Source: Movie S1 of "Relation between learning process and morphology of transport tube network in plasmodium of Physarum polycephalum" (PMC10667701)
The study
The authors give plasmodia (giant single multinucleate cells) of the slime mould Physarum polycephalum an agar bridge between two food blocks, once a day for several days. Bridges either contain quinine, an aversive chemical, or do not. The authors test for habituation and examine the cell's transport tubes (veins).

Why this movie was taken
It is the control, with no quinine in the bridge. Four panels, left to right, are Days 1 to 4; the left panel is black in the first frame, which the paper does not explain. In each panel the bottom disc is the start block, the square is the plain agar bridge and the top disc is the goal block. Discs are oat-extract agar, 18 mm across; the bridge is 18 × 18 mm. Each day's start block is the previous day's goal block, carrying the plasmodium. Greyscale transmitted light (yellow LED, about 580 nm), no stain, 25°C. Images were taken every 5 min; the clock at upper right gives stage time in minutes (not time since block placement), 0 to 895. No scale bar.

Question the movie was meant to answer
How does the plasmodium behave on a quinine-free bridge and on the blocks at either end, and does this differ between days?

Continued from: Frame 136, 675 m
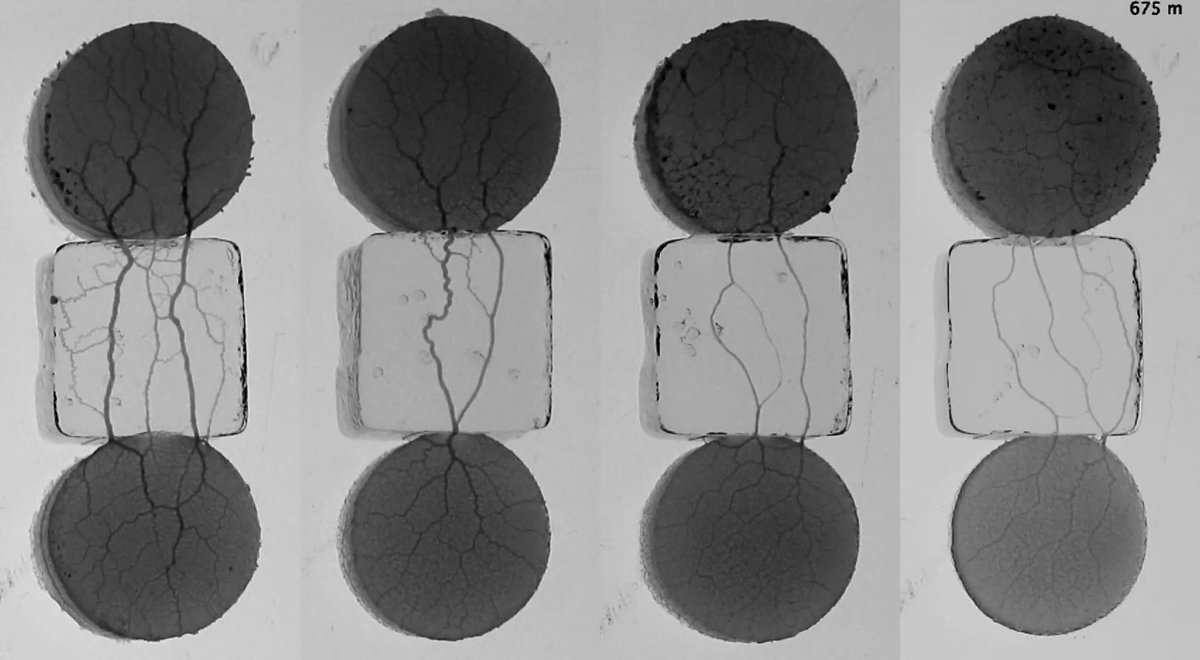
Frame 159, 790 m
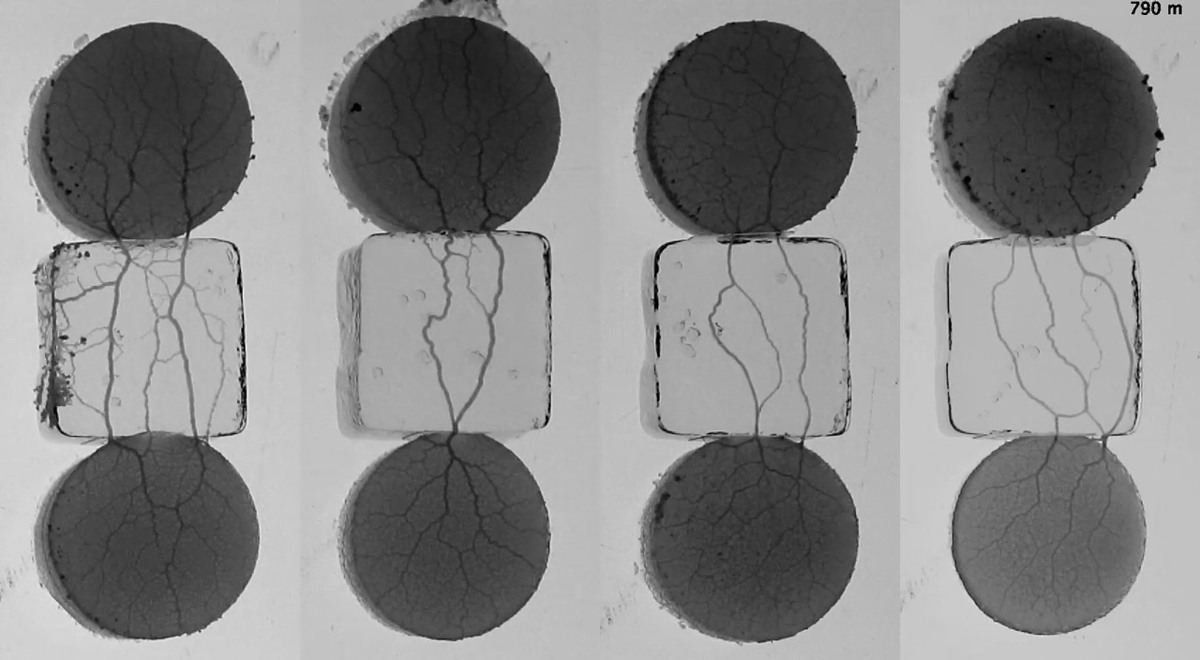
With their food blocks occupied, the cells on Days 1 and 2 are now growing clearly beyond them. On Day 1, one small knob on the bridge's side wall becomes a two-lobed sheet by 715 m, then creeps along the wall toward the start block, spanning most of the side by 790 m. The side vein reaching it thickens by 715–730 m, and the earlier sheet then breaks into dense knobs and gaps. Protoplasm delivered from the trunk probably feeds the advancing tip, while the area behind drains. The retained side veins thus served a new front. Depleted food could be the trigger, but this is a guess.

Day 2's outgrowth now lasts: the lobed fringe beyond its far margin covers about 6 mm² by 700 m and about 18 mm² by 780 m, as its kinked trunk narrows and smooths and the other thickens, suggesting rerouted flow.

Day 3's scattered clots disperse, but a dense band stays along one flank of its goal block, and some clots appear on its start block by 790 m. Day 4's goal veins fade and return repeatedly, then its bridge and start-block veins thicken, consistent with continued exchange. By 780 m it also pushes dense knobs and small pale lobes just past its goal margin, so weak outgrowth is not confined to Days 1 and 2.

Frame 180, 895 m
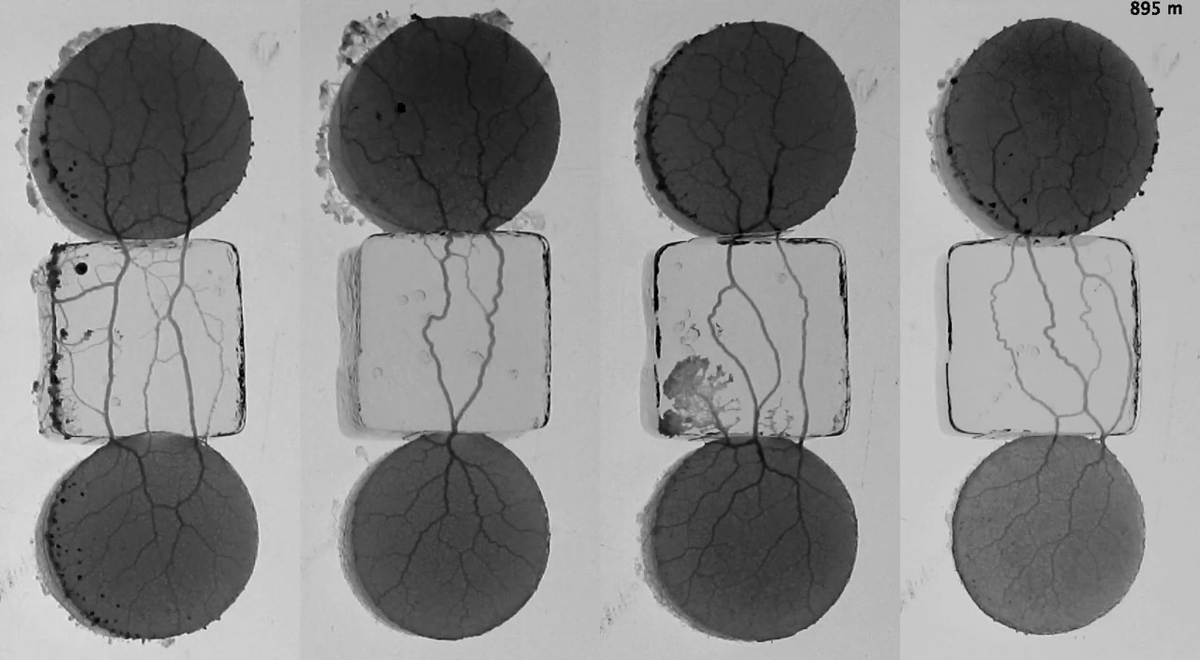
The Day 3 cell is now also leaving its occupied food, re-entering the bridge from the start-block end. Dense knobs rise on both sides of the trunk by 810 m, but their fates diverge. One opens from about 830–840 m into a branched fan about 7 mm long by 895 m, while the other stalls and is reduced to thin branches by 860 m. The cell is probably concentrating protoplasm in the more compliant outgrowth, as the nearby trunk and start-block veins thicken.

The outer Day 3 bridge vein turns wavy as it swells at 810 m and straightens by 860 m. It then stays straight at 865–885 m although often as full as at 810 m, so waviness is reversible but not set by filling alone.

Day 1's side-wall sheet reaches the start-block corner of the bridge by 805 m, then fragments into knobs by 825 m, as clots gather along the start-block margin and the fringe beyond its goal block doubles to about 11 mm². Day 2's outer fringe, the largest, grows from about 18 to 31 mm² while much of it pales, probably as protoplasm spreads thinner. Day 4 shows only small knobs and lobes at its goal margin, its bridge veins growing wavier. The extent of outgrowth, like crossing, gives no clear evidence of learning here.

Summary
Each plasmodium is one giant cell that spreads by driving protoplasm through veins into a softer front. On Days 2 to 4, dense clumps on the start block dwindle as veins converge on the crossing point and a fan grows onto the bridge (0–55 m); a small Day 3 lobe is already there at 0 m. Day 1 appears only at 10 m, already on the bridge. The fronts alternate between filling, fingering and fusing. Visible colonisation of oat agar begins at about 100 m on Day 2 and 115–125 m on the others, first as dense lobes and later as smoother sheets. Meanwhile the bridge film clears, leaving a few trunks by 330 m.

The cells fill their goal blocks at about 290 m (Day 2), 340 m (Day 1, except a rim sliver that closes near 420 m), 425 m (Day 3) and 510 m (Day 4). Protoplasm then probably shuttles between margin stores and veins, which fade and refill. Probing beyond the goal block recurs from about 500 m on Day 1 and 580 m on Day 2. By 895 m outgrowth is extensive on Day 2, clear on Days 1 and 3 and slight on Day 4, while bridge trunks are bold again on most days.

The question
The movie answers the question partly. It clearly shows that, on all four days, the cell crosses plain agar as a broad, fan-like sheet (55, 125 m), colonises the goal, then reduces its bridge sheet to trunks (330 m). The start block keeps veins throughout, so the cell links both blocks (895 m) rather than abandoning the first.

Days differ in entry site, trunk layout, speed of goal coverage and late outgrowth. Near-complete goal coverage runs Day 2, Day 1, Day 3, Day 4, giving no steady trend with repetition. One sequence per day, unknown placement times and an inherited cell state prevent attributing these differences to experience. Without a quinine group here, habituation cannot be judged.

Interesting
First, early entry sites may set the lasting transport route. Day 2's trunks still converge at 895 m on the junction where its lobe emerged, although Day 4 later uses a second exit. The persistence is clear; its cause is uncertain. Blocking the first junction after crossing, while tracking flow, would test whether the network reroutes easily.

Second, some bridge veins become wavy and straighten again (Day 1, 390–600 m; Day 3, 810–860 m). Buckling under filling is a poor explanation: Day 1's vein smooths as it thickens, and Day 3's is straight at 865–885 m though often as full as when wavy. Active contraction or changing attachment are guesses. Fast imaging of vein length, calibre and tracer flow could separate them.

Third, outgrowth resumes after the food blocks are occupied: beyond the goal margin on Day 2, from one side vein on Day 1 and at the start-block end of the bridge on Day 3. Depleted food could trigger exploration, or local softening could release stored protoplasm; I am unsure which. Replenishing oat extract, or varying its concentration, while mapping cortical stiffness would distinguish them.

